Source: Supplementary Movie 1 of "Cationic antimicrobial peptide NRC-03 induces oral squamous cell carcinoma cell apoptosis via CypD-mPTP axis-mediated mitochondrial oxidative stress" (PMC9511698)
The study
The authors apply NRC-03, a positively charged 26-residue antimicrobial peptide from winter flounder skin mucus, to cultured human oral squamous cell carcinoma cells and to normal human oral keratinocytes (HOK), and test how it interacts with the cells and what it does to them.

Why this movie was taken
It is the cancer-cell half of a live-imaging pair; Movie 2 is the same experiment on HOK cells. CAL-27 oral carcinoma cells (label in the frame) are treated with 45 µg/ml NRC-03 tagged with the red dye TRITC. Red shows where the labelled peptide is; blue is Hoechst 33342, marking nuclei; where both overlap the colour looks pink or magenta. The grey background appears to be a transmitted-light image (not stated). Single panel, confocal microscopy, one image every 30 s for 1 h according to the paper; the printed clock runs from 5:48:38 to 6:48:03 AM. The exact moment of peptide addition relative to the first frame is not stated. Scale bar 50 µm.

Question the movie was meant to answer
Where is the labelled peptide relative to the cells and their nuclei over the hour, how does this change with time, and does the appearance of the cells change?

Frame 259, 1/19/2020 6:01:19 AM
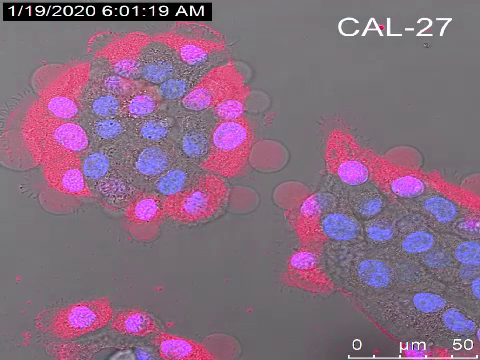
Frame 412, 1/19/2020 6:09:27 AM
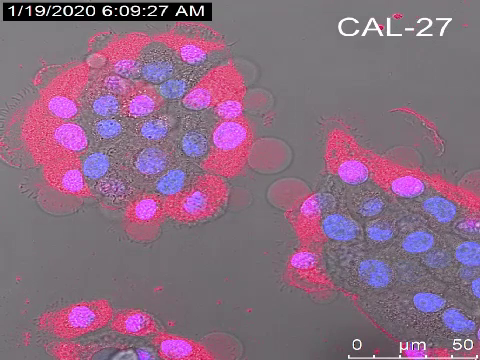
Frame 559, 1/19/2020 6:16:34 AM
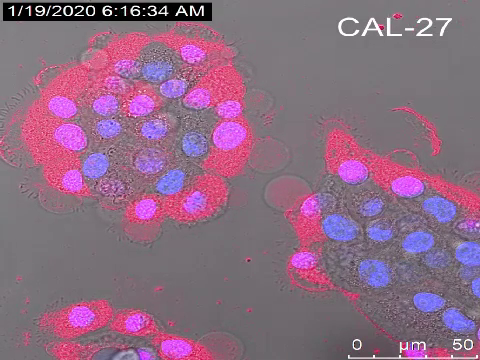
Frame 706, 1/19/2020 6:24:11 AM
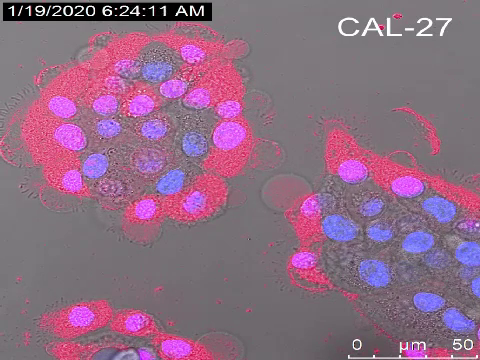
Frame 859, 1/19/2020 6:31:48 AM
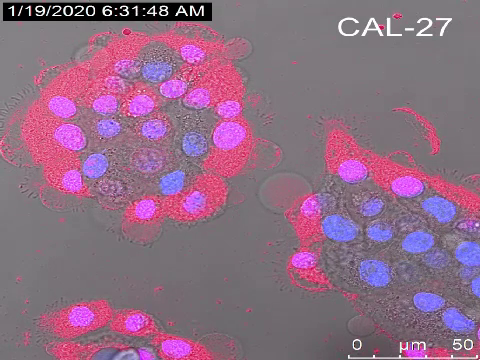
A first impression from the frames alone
Late NRC-03 entry seems to spread outward from one interior cell. Frames: one interior cell gains perinuclear and then nuclear TRITC signal by about 6:00. Its left-hand neighbour's nucleus shifts to strong label at about 6:12-6:22, its right-hand neighbour's at 6:13-6:22, and the cell just below fills slowly from about 6:17 to 6:42. Interior cells further away, such as the right-middle cell and the cell with the angular nucleus, stay mostly unlabelled. Inference: breach of one interior cell may raise risk in its neighbours, for example by opening junctions, exposing lateral membrane, or releasing ions, ATP or proteases. This second, interior-seeded pattern would add to the edge-inward one. Alternatives: the cluster is also nearer the upper rim, shares a thinner or more exposed dorsal surface, or arises by chance in a small sample.

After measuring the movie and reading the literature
"Spread" between inner cells partly late edge entry
Inner cells of a cancer-cell island do fill with labelled peptide one after another, but one of the three supposed neighbours clearly fills from the open edge of the island and a second probably does, so the movie does not show entry spreading outward from the first inner cell.

The first reader saw an interior cell of the upper CAL-27 island take up labelled NRC-03, followed by its left, right and lower neighbours, and suggested that breach of one interior cell endangers the next. The tests that would prove or exclude this (ablation, blockers, a membrane stain, a z-stack, more islands) cannot be run on this movie. What can be checked is order and direction.

The order holds for 3 of 3 named neighbours. The field hardly moves. One brightness step, at frame 161, affects even empty background, so I compared later changes only. The first interior nucleus, P, passes a fixed level at 11 min, its left neighbour at 24, its right at 28.5 and its lower at 30.5 min. But two nuclei on P's rim side are labelled before it. Of five nearby nuclei still dark when P began, two never reach the level, and a separate patch rises late far from P.

If entry spread from P in the simplest way, the side facing P should fill first. One neighbour of three clearly does the opposite. The right neighbour belongs to a long strip reaching the island edge, and its cytoplasm fills from the rim end inward, 26.4 to 29.0 min, under every setting tried (rho -0.74 to -0.95), with a reddening bleb at the rim end. Its nucleus alone shows no such gradient, and if anything a weak reverse one. The left neighbour probably fills the same way: its strip half-rises at 20.8 min at the rim and the nucleus at 24.4. But that strip tracks nucleus 4 better than nucleus 2, so it may be another cell. The lower neighbour shows no consistent direction. Across ten interior nuclei, fill time does not follow distance from P, with little power.

So the seed idea is not needed for one neighbour, probably not for the second, and is untested for the third. Entry of P and the lower cell through the top surface is my inference. A neighbour signal that makes a cell break at its exposed end, or an effect from already filled rim cells, is not excluded. The right island shows no interior-seeded group; the HOK movie cannot test the idea.

Fig. 4a shows this field, including some filled interior cells at 30 min, but the passages read do not discuss filling order. Greater exposure of edge cells is known for interferon, and death waves exist for ferroptosis. What remains is a caution: a deep nucleus does not prove that its cell is away from the edge.

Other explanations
1. Breach of P raises risk in its neighbours. For: Q lies next to P and fills later; weak P-side-first trend in part of Q (cytoplasm rho up to +0.40 at 30% rise, near 0 at 50-70%). Against: cell 8 fills from the far side, nuclei 5 and 7 do not fill fully, and the 16/20 patch arises apart from P. Q's nucleus goes the other way in its first rise (rho -0.25 to -0.53). About 10%.
2. Neighbour effect from cells other than P (early-filled rim cells, or cell 4 onto nucleus 2). For: both strips lie between filled rim cells, and strip 2 tracks nucleus 4. Against: the free edge is there too, so the two cannot be separated. About 15%.
3. P and Q breached at their own top surface, out of plane. For: no lateral front in Q; P warms over its whole area. Untested without z. About 55% for these two cells.
4. Chance order in few cells (n=10). Not excluded and compatible with 3.
5. Artefact. The brightness step is at frame 161; codec refreshes (301, 601, 901) do not coincide with filling of 2 and 8. Under 5% for the order. Out-of-focus haze may explain the slow rise and fall in 7 and 14.

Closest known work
Nearest, opened: PMC10912784. Edge cells of epithelial colonies respond more to interferon because the receptor is basolateral and interior cells are sealed. Same edge-versus-centre logic; different agent and time scale. What is left as new here is only a detail: a deep-lying nucleus can belong to a cell that touches the edge.
PMC3262215 (opened): NRC-03 damages breast cancer cell membranes and reaches the nucleus within 30 s, fixed cells. Same peptide; no cell-to-cell order in the passages read.
PMC11639682 (opened): ferroptosis spreads between cells as waves of about 5.5 um/min, and it notes bystander effects of 2-3 cells. That is the kind of spread proposed; no such front from P is shown here.
PMC9511698 is the source.
Abstract only: PMC6410202 (PN159 opens tight junctions); PMC5596576 (melittin lysis).

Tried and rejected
- Distance-from-P test over ten interior nuclei: no relation, low power. Trying other cells as the 'seed' gave rho -0.42 to 0.53, so P is not special.
- Automatic island mask was rough (cuts into the lower rim and right island); its rim distances were not relied on.
- Gradient test in Q, both rises: no consistent direction. An earlier line scan hinted that Q's lower end was first (28.5 vs 31 min); the wider test did not settle it.
- First draft said the left neighbour's strip was its own cytoplasm; a check shows this is uncertain, so the claim was narrowed.
- Correlation maps also pick up slow trends common to many cells.
- HOK movie: uninformative.
- Searches for AMP entry spreading between human cells found no direct match.

